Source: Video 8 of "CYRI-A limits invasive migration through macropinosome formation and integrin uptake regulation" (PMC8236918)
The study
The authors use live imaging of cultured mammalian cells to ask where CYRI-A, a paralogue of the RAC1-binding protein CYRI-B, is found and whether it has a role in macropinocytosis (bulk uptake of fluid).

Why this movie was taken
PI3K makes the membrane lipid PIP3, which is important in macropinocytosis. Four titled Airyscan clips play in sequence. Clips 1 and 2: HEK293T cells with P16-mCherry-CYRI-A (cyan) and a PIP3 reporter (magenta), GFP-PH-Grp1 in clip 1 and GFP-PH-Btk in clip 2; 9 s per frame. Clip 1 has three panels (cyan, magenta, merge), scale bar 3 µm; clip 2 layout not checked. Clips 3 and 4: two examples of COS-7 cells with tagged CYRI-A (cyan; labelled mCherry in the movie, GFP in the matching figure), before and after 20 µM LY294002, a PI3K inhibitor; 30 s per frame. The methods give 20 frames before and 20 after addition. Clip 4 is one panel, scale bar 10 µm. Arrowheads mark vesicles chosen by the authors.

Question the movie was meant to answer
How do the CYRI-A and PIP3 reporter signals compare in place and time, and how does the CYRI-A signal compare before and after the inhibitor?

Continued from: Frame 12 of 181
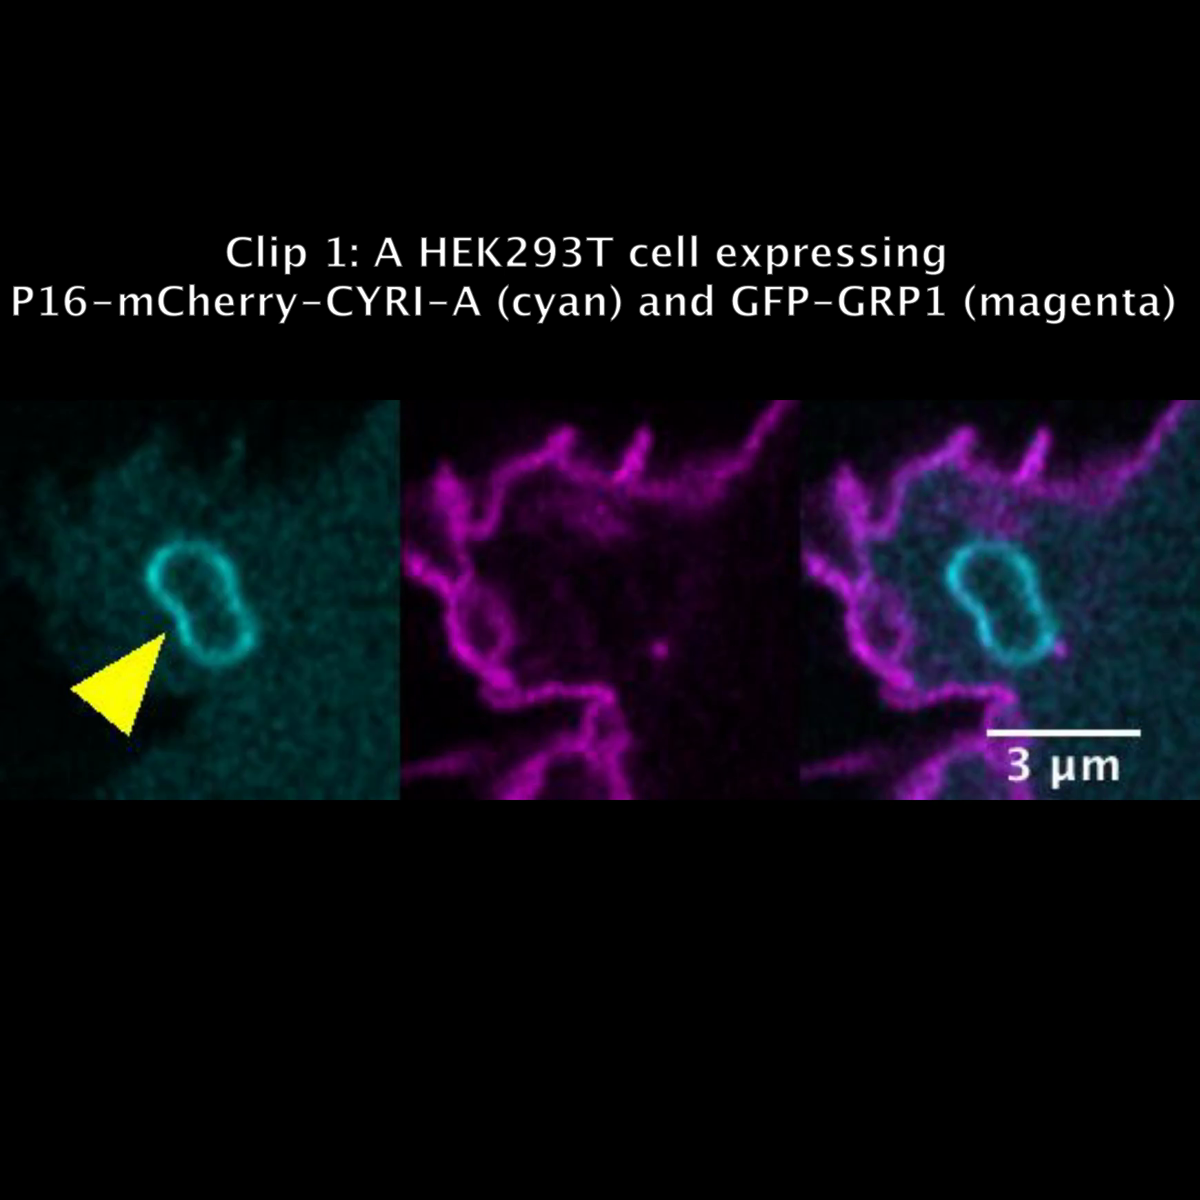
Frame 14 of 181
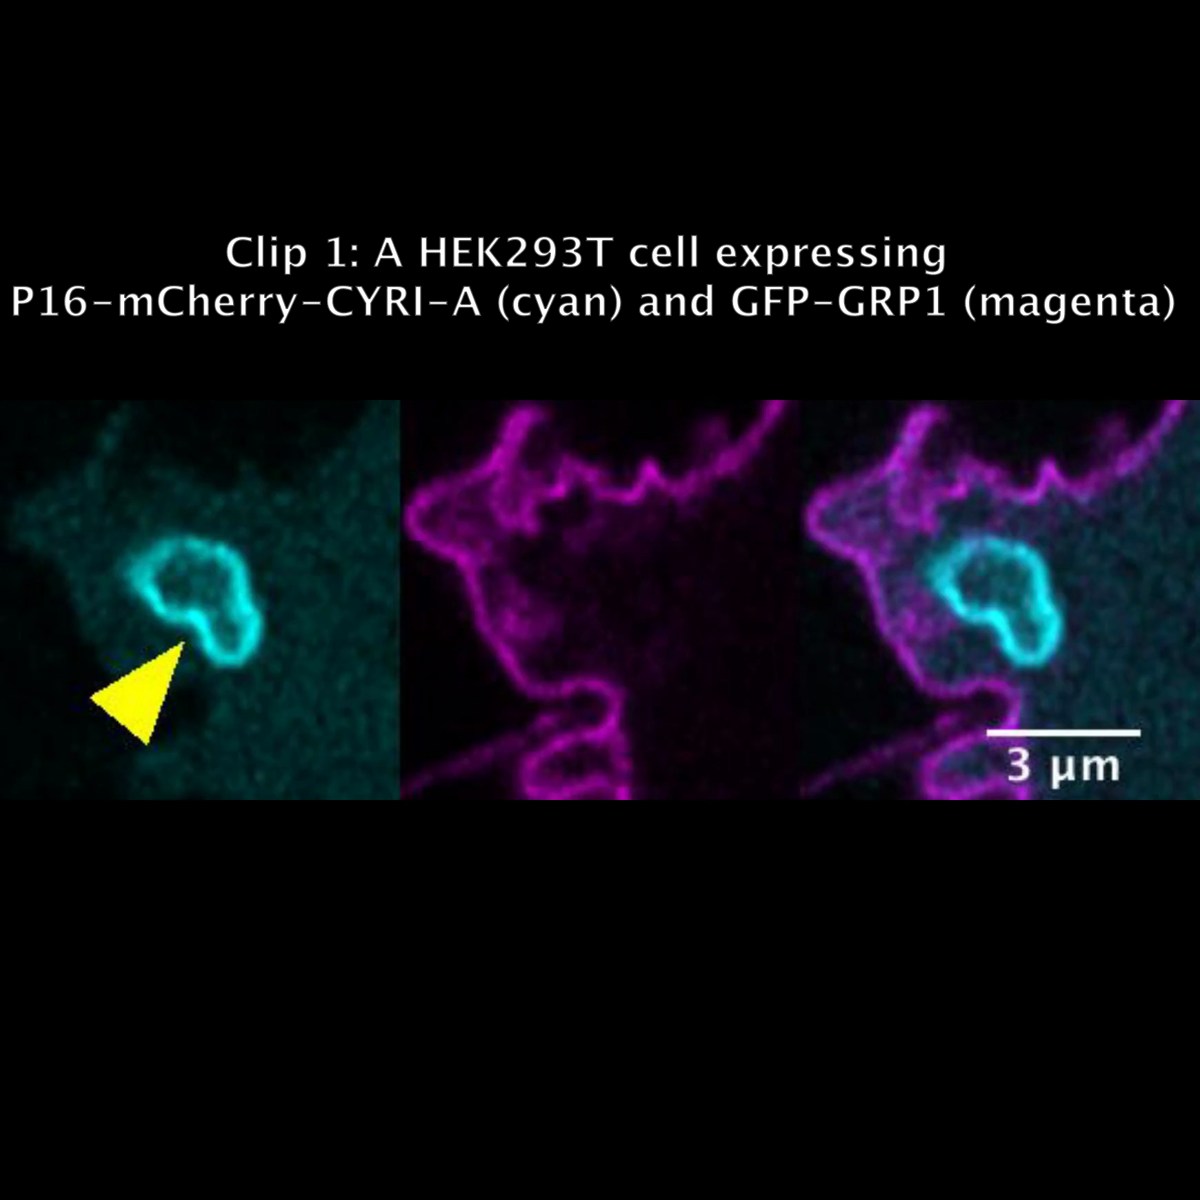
The cell keeps loading CYRI-A onto the internal macropinosome. The ring brightens over both 9 s steps while cytoplasmic CYRI-A does not, so this is real accumulation rather than overall brightening. With PIP3 still undetectable on this membrane, ongoing recruitment needs no high local PIP3. Retained active RAC1 could hold CYRI-A there, but RAC1 isn't imaged.

The macropinosome doesn't relax into a sphere; it bends, with one broad lobe and one narrower lobe sharing a continuous lumen. Incomplete rounding after fusion, fluid loss leaving excess membrane, or cytoskeletal forces could explain this. The side facing the cell edge now looks thick and fuzzy, perhaps from tilted membrane or small attached CYRI-A structures.

The PIP3 spot moved about 0.6 µm away from the ring, then disappeared, so it was probably a separate small vesicle. Meanwhile, the peripheral PIP3-lined pocket lost its lumen and faded to haze without gaining CYRI-A, probably another abortive fold, as the cell edge spread outward beside it.

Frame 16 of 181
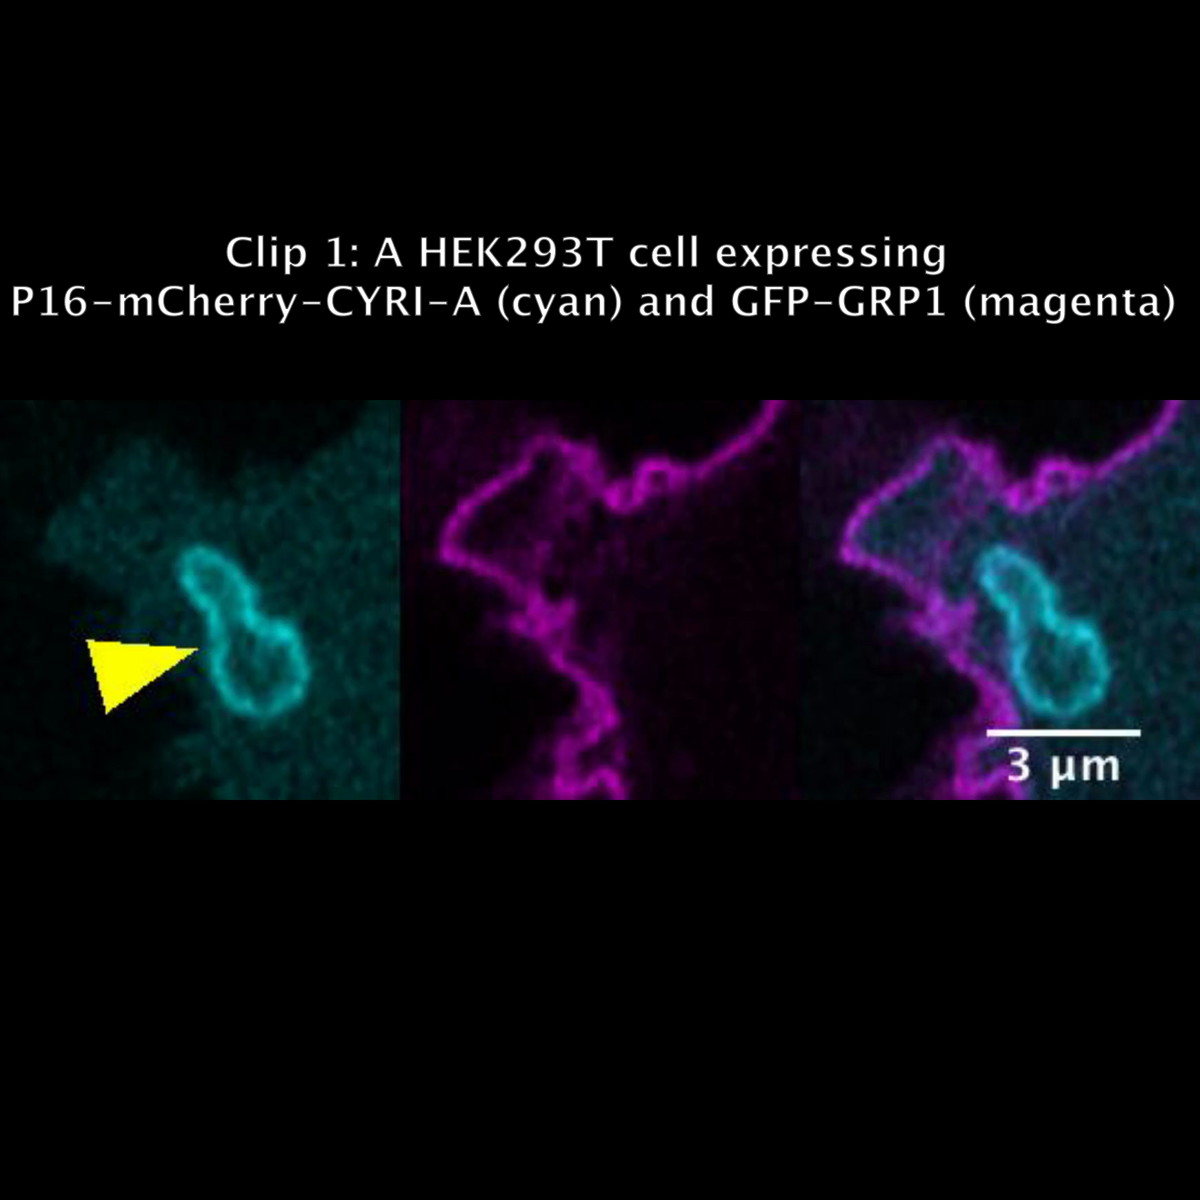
The CYRI-A coat on the macropinosome has stopped building and now thins, while the vesicle remodels. The ring stayed bright for 9 s, then dimmed all round in the next 9 s with no matching drop in cytoplasmic CYRI-A. Net release, perhaps as active RAC1 declines, could explain this. Spreading over more membrane or a focus shift could too, since the whole outline changed at that step.

The vesicle is now a dumbbell about 3.5 µm long, with its narrow lobe nearer the plasma membrane and its broad lobe deeper, the reverse of before. Fluid may have been squeezed through the waist, or the vesicle may have rotated. The fuzzy patch gave way to the narrow lobe, so it could have been that membrane seen tilted, or a small vesicle that fused. The waist remains open, with no scission.

PIP3 stays undetectable here. The nearby cell edge, still PIP3-rich, retracts about 1 µm and crumples as the peripheral haze disappears.

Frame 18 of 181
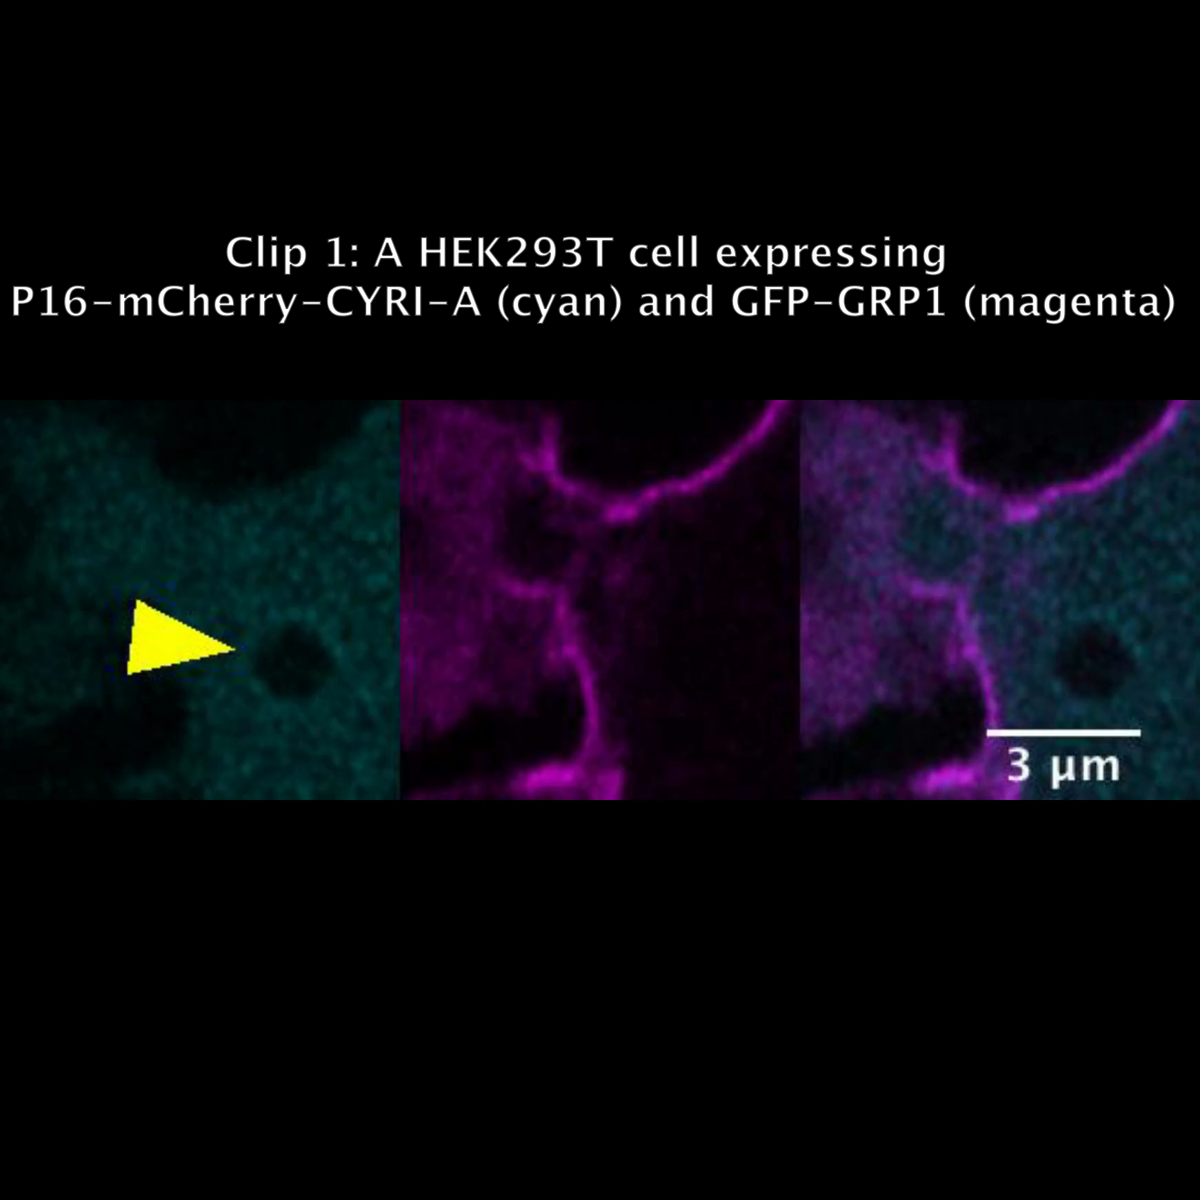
The macropinosome sheds its CYRI-A coat and rounds up. The ring dims sharply within 9 s and is undetectable 9 s later, but the lumen remains a crisp hole about 1.5 µm across in steady cytoplasmic CYRI-A. Net release therefore explains the loss better than the focus shift or membrane spreading considered earlier. The clear coat lasted only about a minute, entirely after PIP3 had gone. CYRI-A may leave as active RAC1 runs down on this membrane, which would make the coat a brief transition step rather than a lasting vesicle identity, but RAC1 isn't imaged.

The narrow lobe collapses to a faint CYRI-A streak beside the rounded vesicle, then vanishes. Its fluid may have drained into the broad lobe, or it may have pinched off as a tubule; no scission is seen.

PIP3 doesn't return here. Outside, a thin lamella spreads, its diffuse PH-Grp1 probably marking membrane seen face-on, so the cell's edge keeps PI3K signalling.

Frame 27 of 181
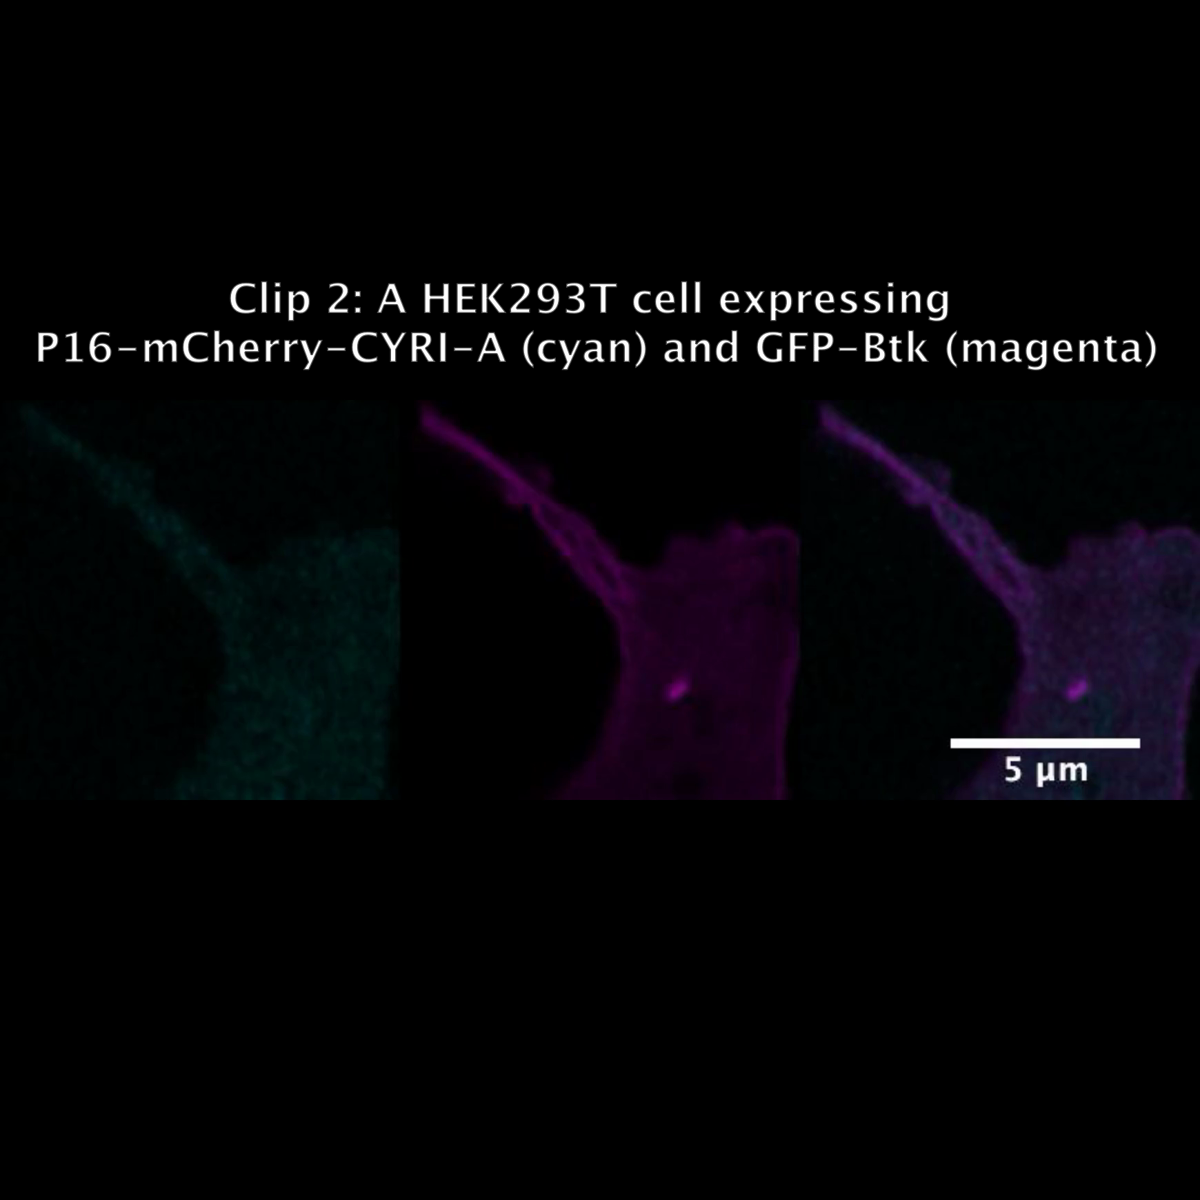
In its last frames, the first cell keeps the macropinosome as a bare, roughly 1.5 µm lumen; neither CYRI-A nor PIP3 returns over about 27 s. The vesicle therefore outlasts both signals, consistent with CYRI-A marking a passing stage. The cell edge stays rich in PIP3 as the lamella outside thickens: cytoplasmic CYRI-A spreads into it, and much of the old internal PIP3 boundary fades.

The movie now turns to a second HEK293T cell, where PH-Btk, a different PIP3-binding domain, tests whether the sequence depends on PH-Grp1. PH-Btk lines the folds and narrow gaps of a thin arm more than 6 µm long, so macropinocytic folding may be under way there. Its higher cytoplasmic signal probably reflects unbound reporter. CYRI-A is diffuse in the arm and cell body, with no ring. A short internal PH-Btk focus has no matching CYRI-A; it could be a small PIP3-positive vesicle or a reporter aggregate. One frame can't establish order in this cell.

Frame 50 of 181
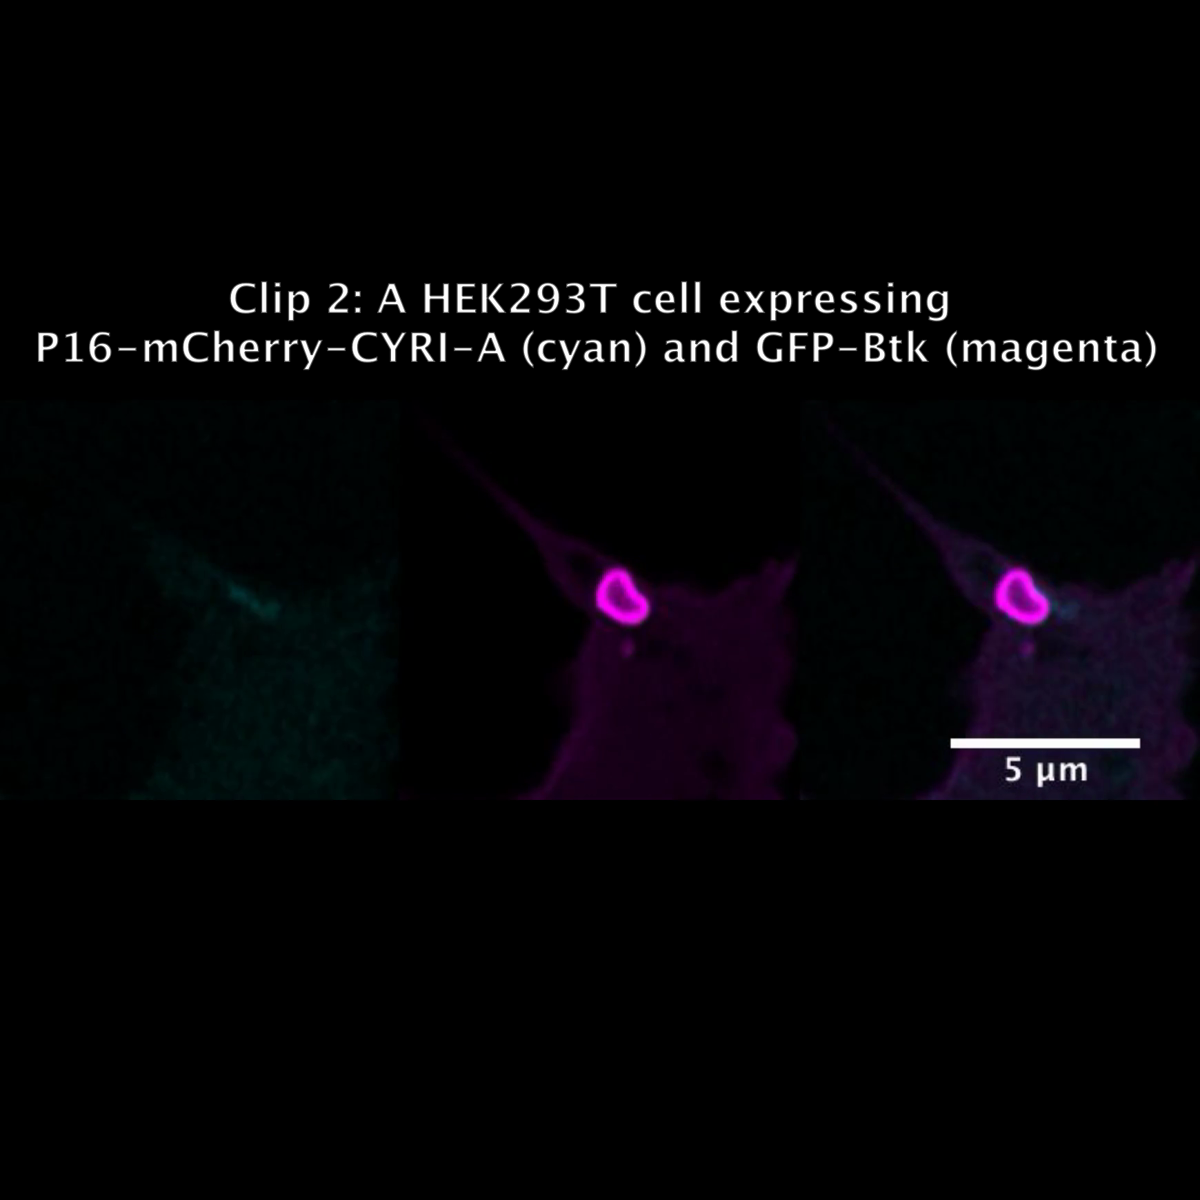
The second cell also puts PIP3 on the arrowed vesicle before CYRI-A, but here the two signals overlap. The arm first widens and its folds enclose a PH-Btk-lined pocket without a CYRI-A rim. About 36 s later CYRI-A coats the same elongated compartment while PH-Btk is still on it. The PH-Btk outline then holds steady for about 36 s as CYRI-A builds, and fades to background over the next minute, unlike the gap in the first cell. CYRI-A can therefore load before PIP3 has gone. The coat lasts about two minutes, longer than before, as the vesicle shortens; its dark lumen stays in view after the ring has faded, so CYRI-A was released.

A neighbouring vesicle behaves differently: its PH-Btk rim brightens well beyond the plasma membrane and lasts at least 135 s without a CYRI-A ring. Local PI3K is probably still making PIP3 there, so strong PIP3 alone doesn't recruit CYRI-A, and clearance timing is set vesicle by vesicle. A short CYRI-A streak now abuts its side toward the cell body, perhaps a tubule or early recruitment. Both vesicles move toward the cell body as the arm retracts.

